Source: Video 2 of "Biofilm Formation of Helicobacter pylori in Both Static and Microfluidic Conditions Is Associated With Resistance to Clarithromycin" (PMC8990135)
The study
The authors grow clinical Helicobacter pylori strains with different antibiotic resistance profiles and compare the biofilms they form, first in static plates and then under flow in the Bioflux 1000 microfluidic system.

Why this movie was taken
It belongs to the group of movies (Videos 2-4) cited where the flow method was being set up and incubation times of 24, 48 and 72 h were compared. In the chosen model, a suspension of live bacteria (10^8 CFU/mL) in BHI broth with 2% fetal calf serum flows continuously through a microcapillary precoated with medium, at 0.1 dyne/cm2, 37°C, in microaerophilic conditions; 0.15 and 0.2 dyne/cm2 were also tried. One greyscale panel, apparently transmitted light with no fluorescent marker, shows part of a microcapillary. The file has no descriptive caption; the strain, the exact flow rate, the frame interval, the total duration and the scale are not given for this movie.

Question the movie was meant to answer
What happens over time to bacteria in the microcapillary under continuous flow, and does the amount, position or size of any attached material change?

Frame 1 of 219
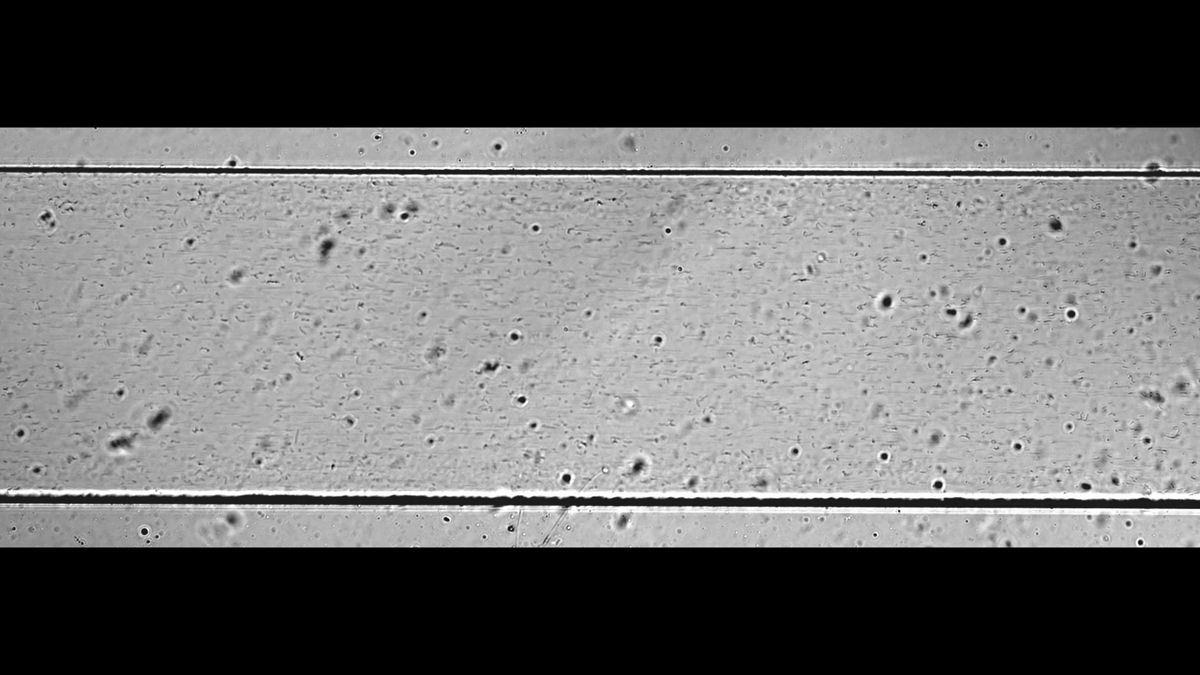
Helicobacter pylori, a curved, flagellated, microaerophilic rod, is here a sparse population of mostly single cells and short groups, sharing the channel between wall-bound and drifting states. Each cell carried in the BHI stream can either pass through or touch the wall and stick, because the fluid slows almost to a halt at the surface. In other work, attached H. pylori multiply, hold one another with outer-membrane proteins and build a matrix of polysaccharide, protein, extracellular DNA and vesicles. Flow supplies nutrients and new cells, but its shear also pulls at weakly anchored ones, so the experiment asks whether adhesion and growth outpace removal.

At this moment, the bacteria show no continuous biofilm. Sharp, short, bent rods scattered between the two channel walls are probably cells resting on or close to the surface, some joined end to end or in small clusters. Faint streaks parallel to the walls are probably cells swept along during the exposure, although one frame cannot prove motion or its direction. The larger round, haloed bodies also occur outside the channel, so many are probably particles or device defects rather than microcolonies. The blurred clumps inside could be out-of-focus aggregates; whether they stay put or grow will help decide.

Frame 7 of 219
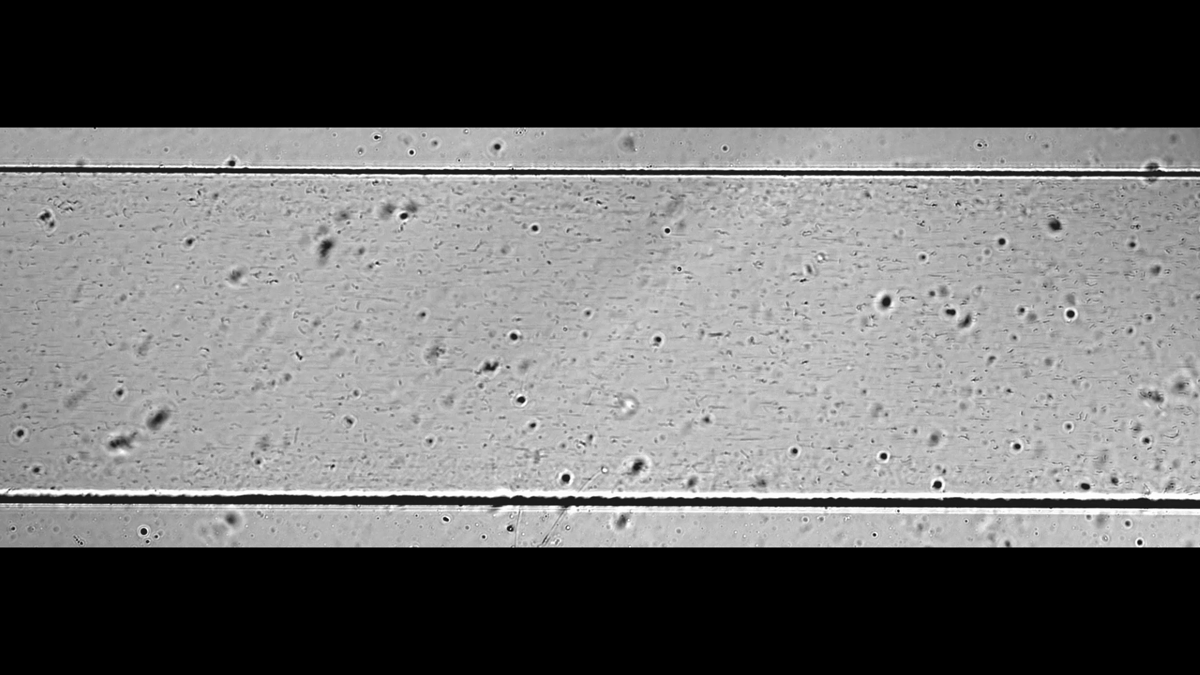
The bacteria are now clearly in two states: a held population that withstands the flow, and a passing one that is replaced. Bent and hooked rods, and a short chain of cells, keep their place and shape from one image to the next, so their adhesion is strong enough to resist the drag over that time, probably through surface proteins on the medium-coated wall. The streaks between them have all been exchanged for others, which supports the earlier reading that they are drifting cells smeared during the exposure. Only two different images fall in this interval, so this is a single comparison. Longer, fainter streaks are probably cells farther from the wall, where fluid moves faster. Their direction still cannot be read, because no single cell can be followed.

A dark, elongated body newly present beside attached cells could be an arriving cell or small aggregate, or merely one passing by. The blurred clumps neither move nor grow, so they are fixed material, though not necessarily bacterial. Cover is essentially unchanged, so there is no net biofilm gain yet.

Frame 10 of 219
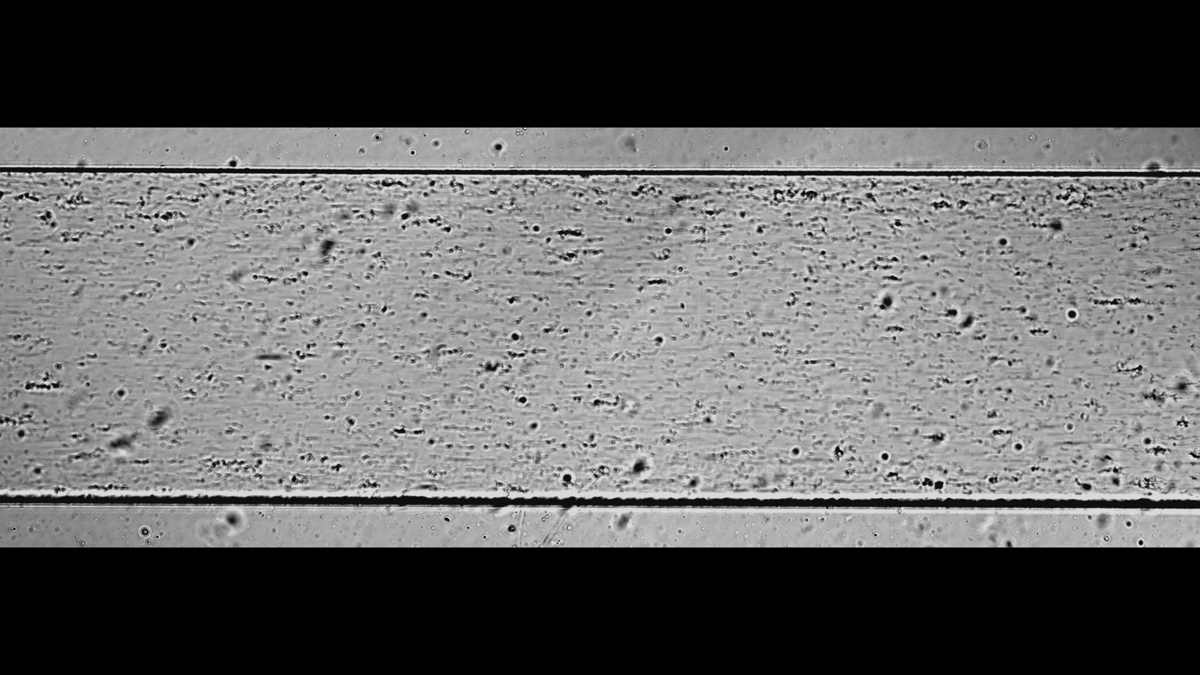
The bacteria have shifted from a sparse film of single cells to many small aggregates: dark, knotted groups now lie across the channel, drawn out along the flow and densest toward both side walls. Shear is weaker near those walls, so cells there probably stick and gather more easily; passing cells may also catch on held ones, and division may add daughters, stretching each group along the stream. Faint streaks persist, so supply by flow appears to continue.

The large haloed bodies and several blurred clumps keep their places through this turnover, which supports reading them as fixed particles or device defects. Most bent rods seen earlier can no longer be recognised, and many cells now look shorter and rounder. Coccoid conversion is known in H. pylori, but a focus shift could also produce this.

Dividing takes hours, so growth could explain this only if a long interval separates these frames. Whether the new groups are anchored or passing through is still untested.

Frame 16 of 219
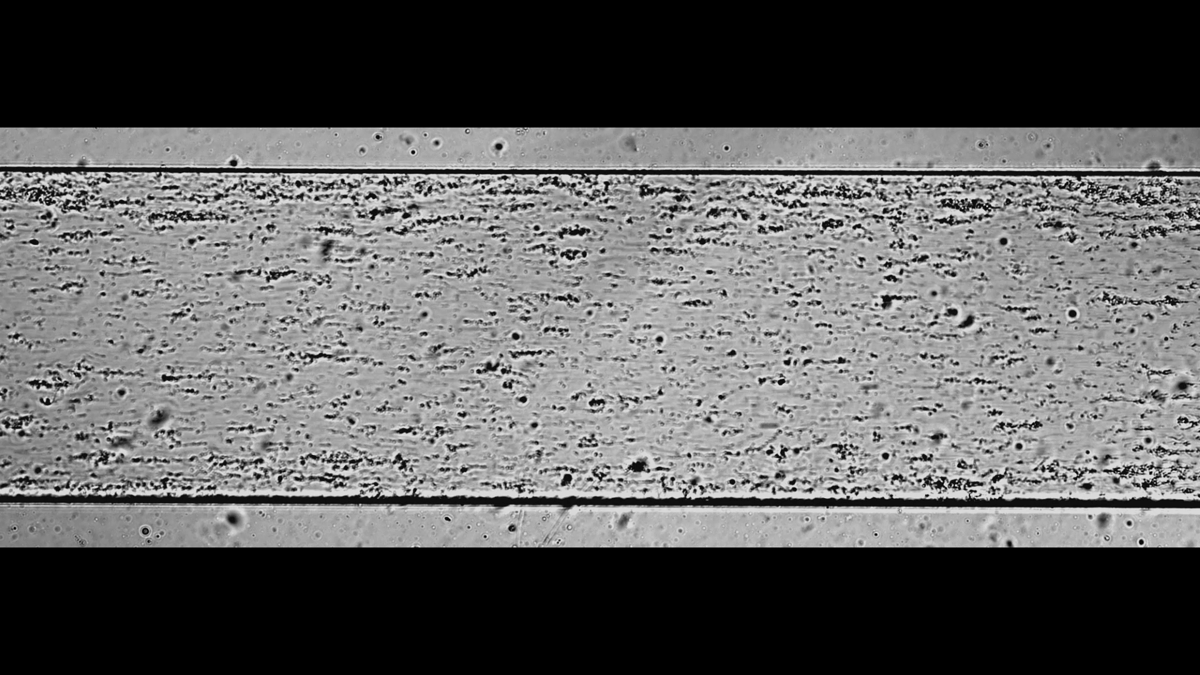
The bacteria are now building anchored biofilm patches, which answers the earlier question of whether the groups were held or passing: several keep their place while gaining cells. One mid-channel string lengthens mainly at one end, first quickly and then more slowly, while its other end stays put. Cells probably collect in its sheltered wake, or daughters are laid out along the flow. Either would give the streamwise strips, but the flow direction remains unknown.

Accumulation is strongest beside both side walls, where neighbouring groups begin to merge into ragged bands. Lower shear in the corners probably lets more cells stay there, while the centre remains patchy. Some small groups loosen or rearrange, so attachment is not uniformly firm.

The haloed bodies barely change, so a focus shift does not explain the gain. Elongated cells still project from patch edges, arguing against wholesale coccoid conversion. Capture and division cannot be separated here, and matrix is not visible.

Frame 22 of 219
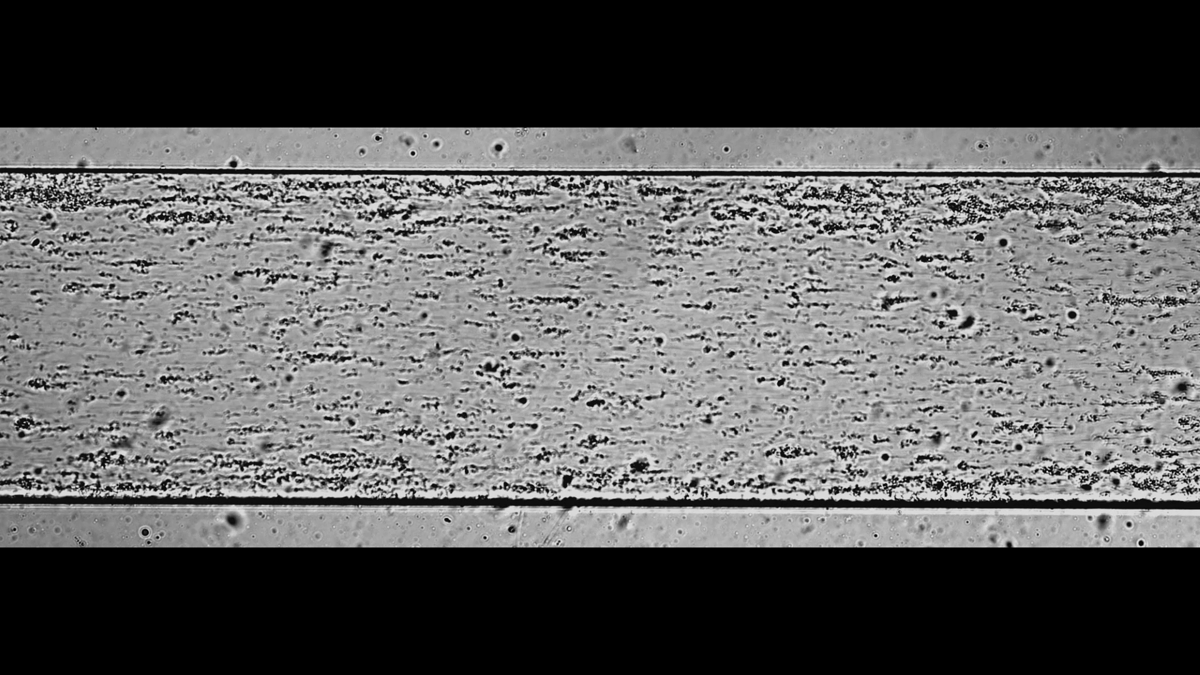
The attached bacteria are consolidating rather than colonising evenly: patches along both side walls gain cells and join their neighbours, while the centre stays patchy. Near one side wall, a compact group first lengthens along the stream, then meets the strips around it to form a loose, porous mat in which small cell bodies can still be told apart. Closer to mid-channel, two separate groups become one string as the gap between them fills.

Each existing patch probably helps the next cells to stay, by slowing the fluid around it and offering cell surfaces to bind; division could add to this. Near the opposite wall, a dense group appears where there were only scattered cells, then persists in looser form. That favours capture of a drifting aggregate there, although the unknown interval leaves growth possible.

Attachment remains reversible or mobile: one anchored mid-channel clump is reshaped from a compact head into a thinner wedge. Several patches taper on the same side, probably downstream. Matrix still cannot be seen.

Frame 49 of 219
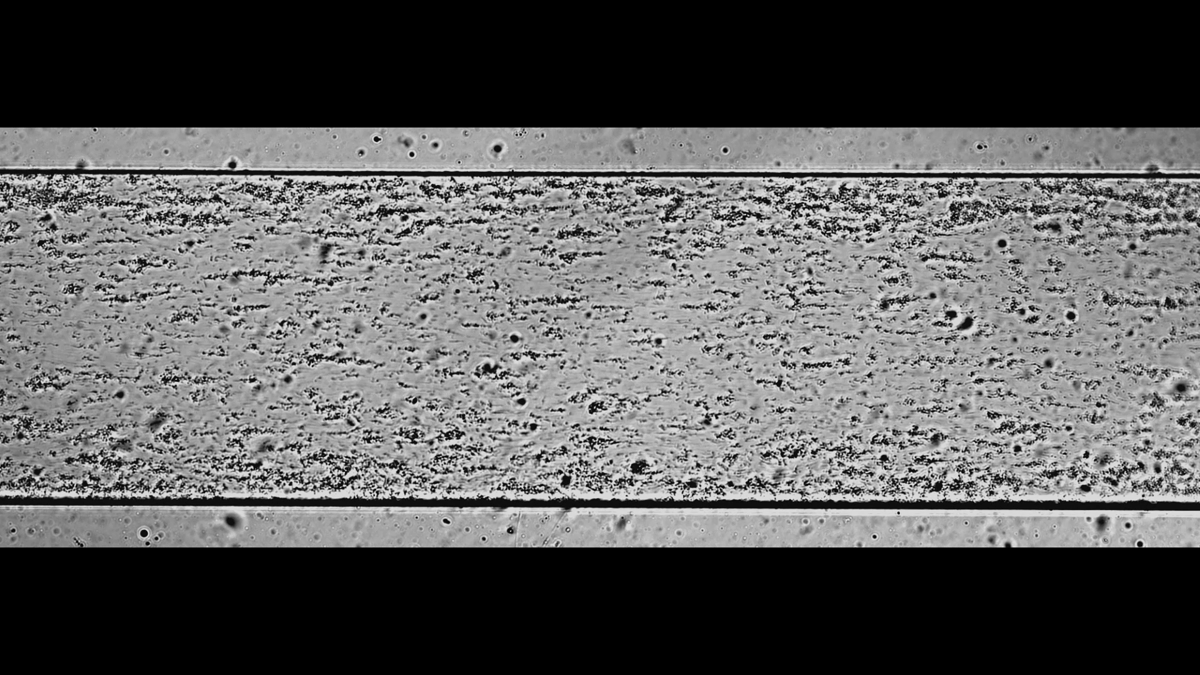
The bacteria are now thickening the patches they already hold rather than founding many new ones. Mid-channel strings keep their positions but widen across the stream as well as along it, and narrow lines become speckled clusters of small cell bodies. Near the side walls, neighbouring clusters broaden into a porous band reaching farther inward, while the centre keeps open lanes. Most of this gain comes early; later changes are smaller.

Sideways spread is harder to explain by trapping in a downstream wake alone. It fits daughters pushing outward from anchored cells, though drifting cells sticking to patch flanks could do the same. One group near a haloed particle becomes a compact oval with a bright rim, so it is probably building upward from the wall.

The granular look could be cells tilted on end, densely packed short rods or some coccoid forms; defocus, plausible toward one end of the field, also rounds cells. No large-scale detachment is visible, so retention plus gain exceeds loss.

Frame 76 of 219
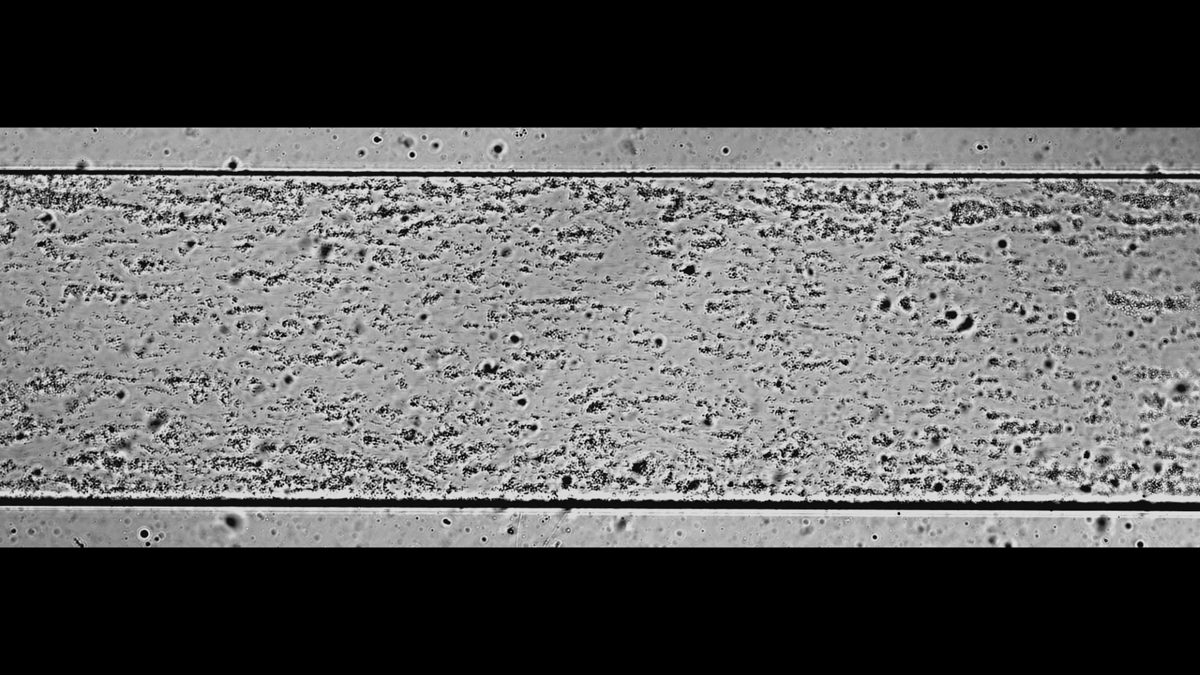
The attached bacteria have stopped gaining ground and are rearranging within the patches they hold. Bands along both side walls and most mid-channel clusters keep their positions, but the area of dark cells slips by about a tenth from its peak. In mid-channel, some thin strings shorten or break into compact, granular groups, while the lanes between stay open. Firmly bound cores probably persist as cells at their edges detach, slide inward or pack together. Capture and division may still add cells, so a plateau does not mean inactivity. Some of the slip could be cells turning on end and looking paler; material outside the channel stays equally sharp, so a general loss of focus is unlikely.

Two compact dark bodies appear in mid-channel, each from one image to the next, and then stay put. One lodges among the clusters where no such mass lay before, which fits a drifting aggregate or debris better than local growth. The other forms beside a haloed particle that has been there from the start: the strip of cells trailing from this particle disappears as the rounded body takes its place. The strip probably contracted into a ball, or was torn away and replaced by a captured aggregate. No large-scale detachment is visible.

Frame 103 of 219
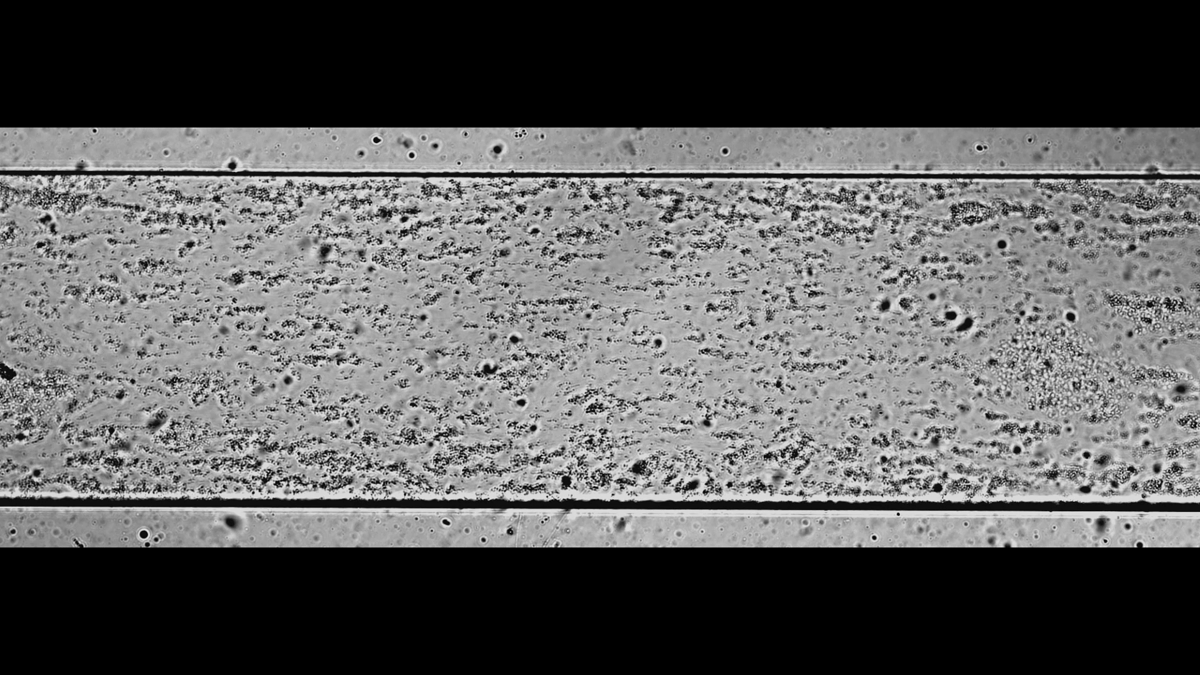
The biofilm is gaining cells again, but locally and by a different route: a broad, loose oval patch of bright-centred, rounded bodies appears abruptly in mid-channel, next to the large haloed particles, then becomes denser and extends along the channel. Established patches barely change meanwhile, so division alone is a poor explanation; a drifting aggregate, or many cells captured together, probably lodged there. The haloed particles may have helped by disturbing the flow.

At the opposite end of the field, a dark, angular body lodges and stays. A similar pale, granular carpet then spreads more gradually among the clusters beside it, with a smaller speckled patch nearby. The body may slow the flow and shelter arriving cells, though it could simply have come with them.

Neighbouring dark cells keep their contrast, so these pale bodies probably lie at another height, in an upper layer or on the opposite wall, rather than reflecting a general focus shift. Coccoid cells remain possible. The plateau noted earlier thus holds for most patches, not for the whole channel.

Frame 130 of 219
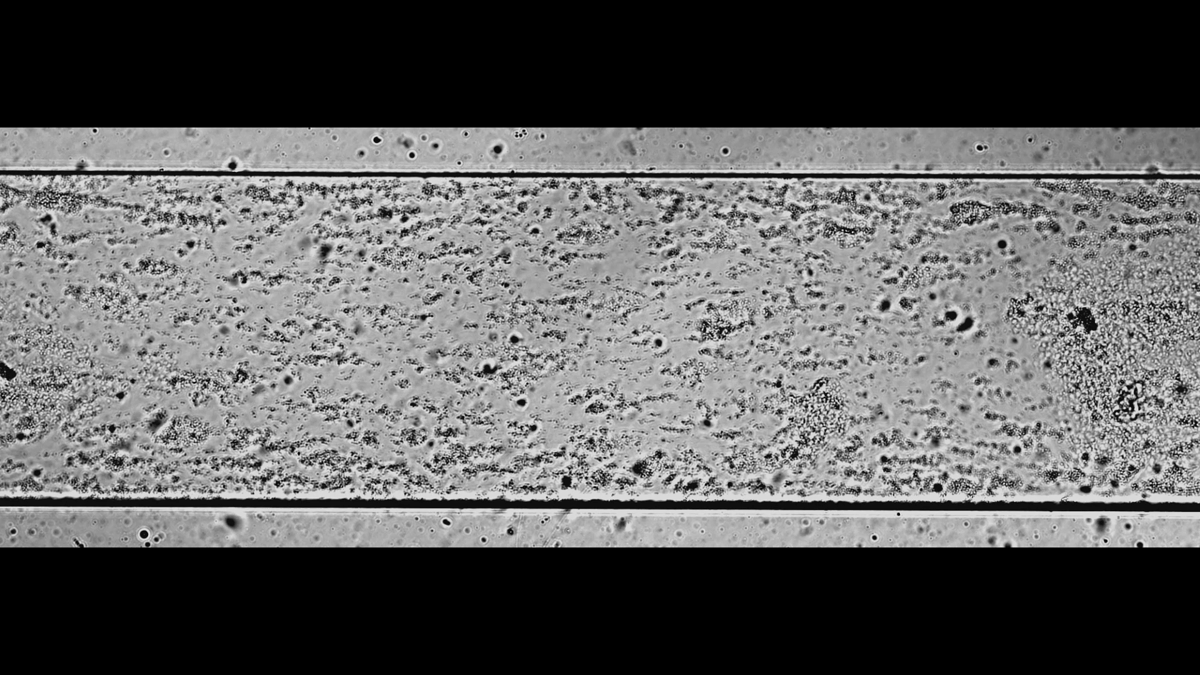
The biofilm now grows mainly as a loose mat that yields to the flow. Early in the interval two dense, dark aggregates appear one after the other in or at the edge of the pale patch, too suddenly for local division, so they probably drifted in and lodged. Both then creep along the channel away from the large haloed particles, while dark clusters and particles beside them stay fixed. The mat's trailing edge later retreats the same way, though it has spread toward both side walls, so it is probably a cohesive layer sliding or stretching over more firmly held cells. Shared matrix could permit this, but is not visible.

On the other side of those particles, further granular aggregates reach mid-channel late and abruptly. One lodges and stays. Another rests for a single image and is gone from that site in the next, when a similar group lies about half a channel width along, in the same direction as the creep. It is probably one aggregate stopping, slipping and catching again, which shows how weak a first attachment can be and gives the best hint yet of flow direction. The carpet near the angular body widens slowly. Most older patches keep their positions, some looking more granular. Rounded bodies could be coccoid or out-of-focus cells.

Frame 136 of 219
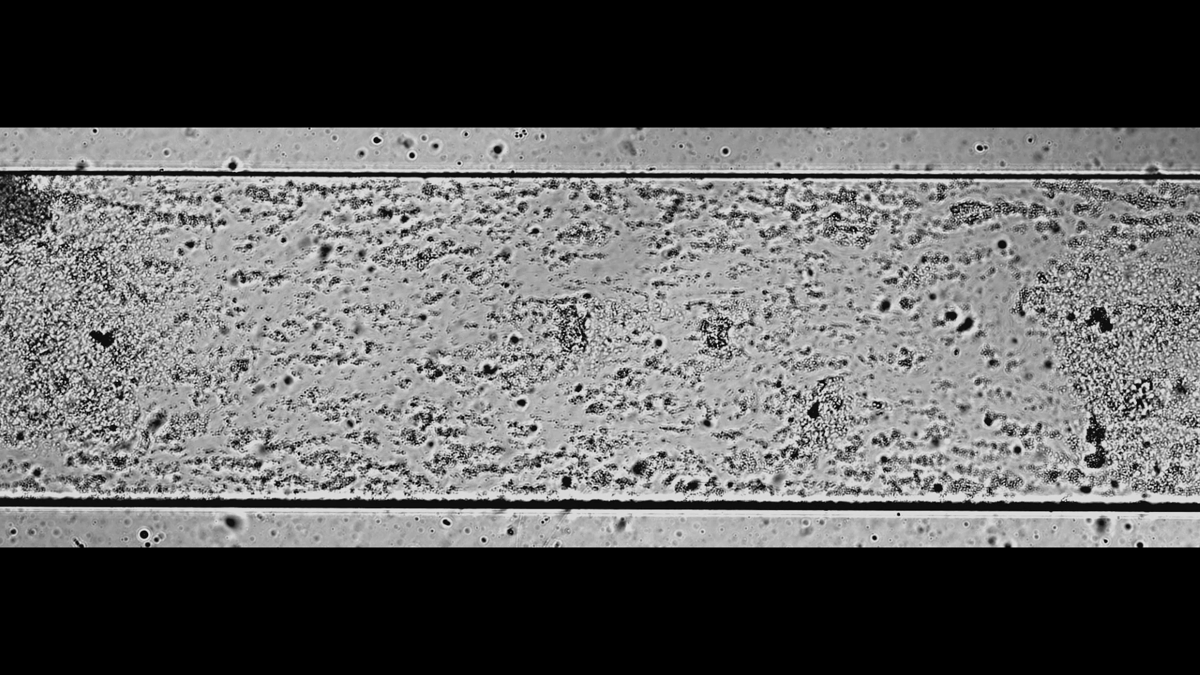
The biofilm now gains most of its cover by delivery rather than by local growth. After little more than slow creep, a broad granular mat abruptly fills the channel end that held the small carpet, with a dense dark mass wedged against one side wall. Division could hardly do this while nearby strips barely change, so the mat was probably a cohesive sheet or shed aggregates carried in from beyond the field. Strips and single clusters at its margin keep their positions, suggesting that it lies over, or settles among, anchored cells.

The dark angular body, earlier described as staying put, has either been carried inward or been replaced by a similar one. Compact dark aggregates also lodge mid-channel and at the edge of the far mat, where an older one still creeps away from this end. Entry and creep thus agree, strengthening the inferred flow direction. Cohesion implies a shared matrix, though none is visible; viability and division remain untested.

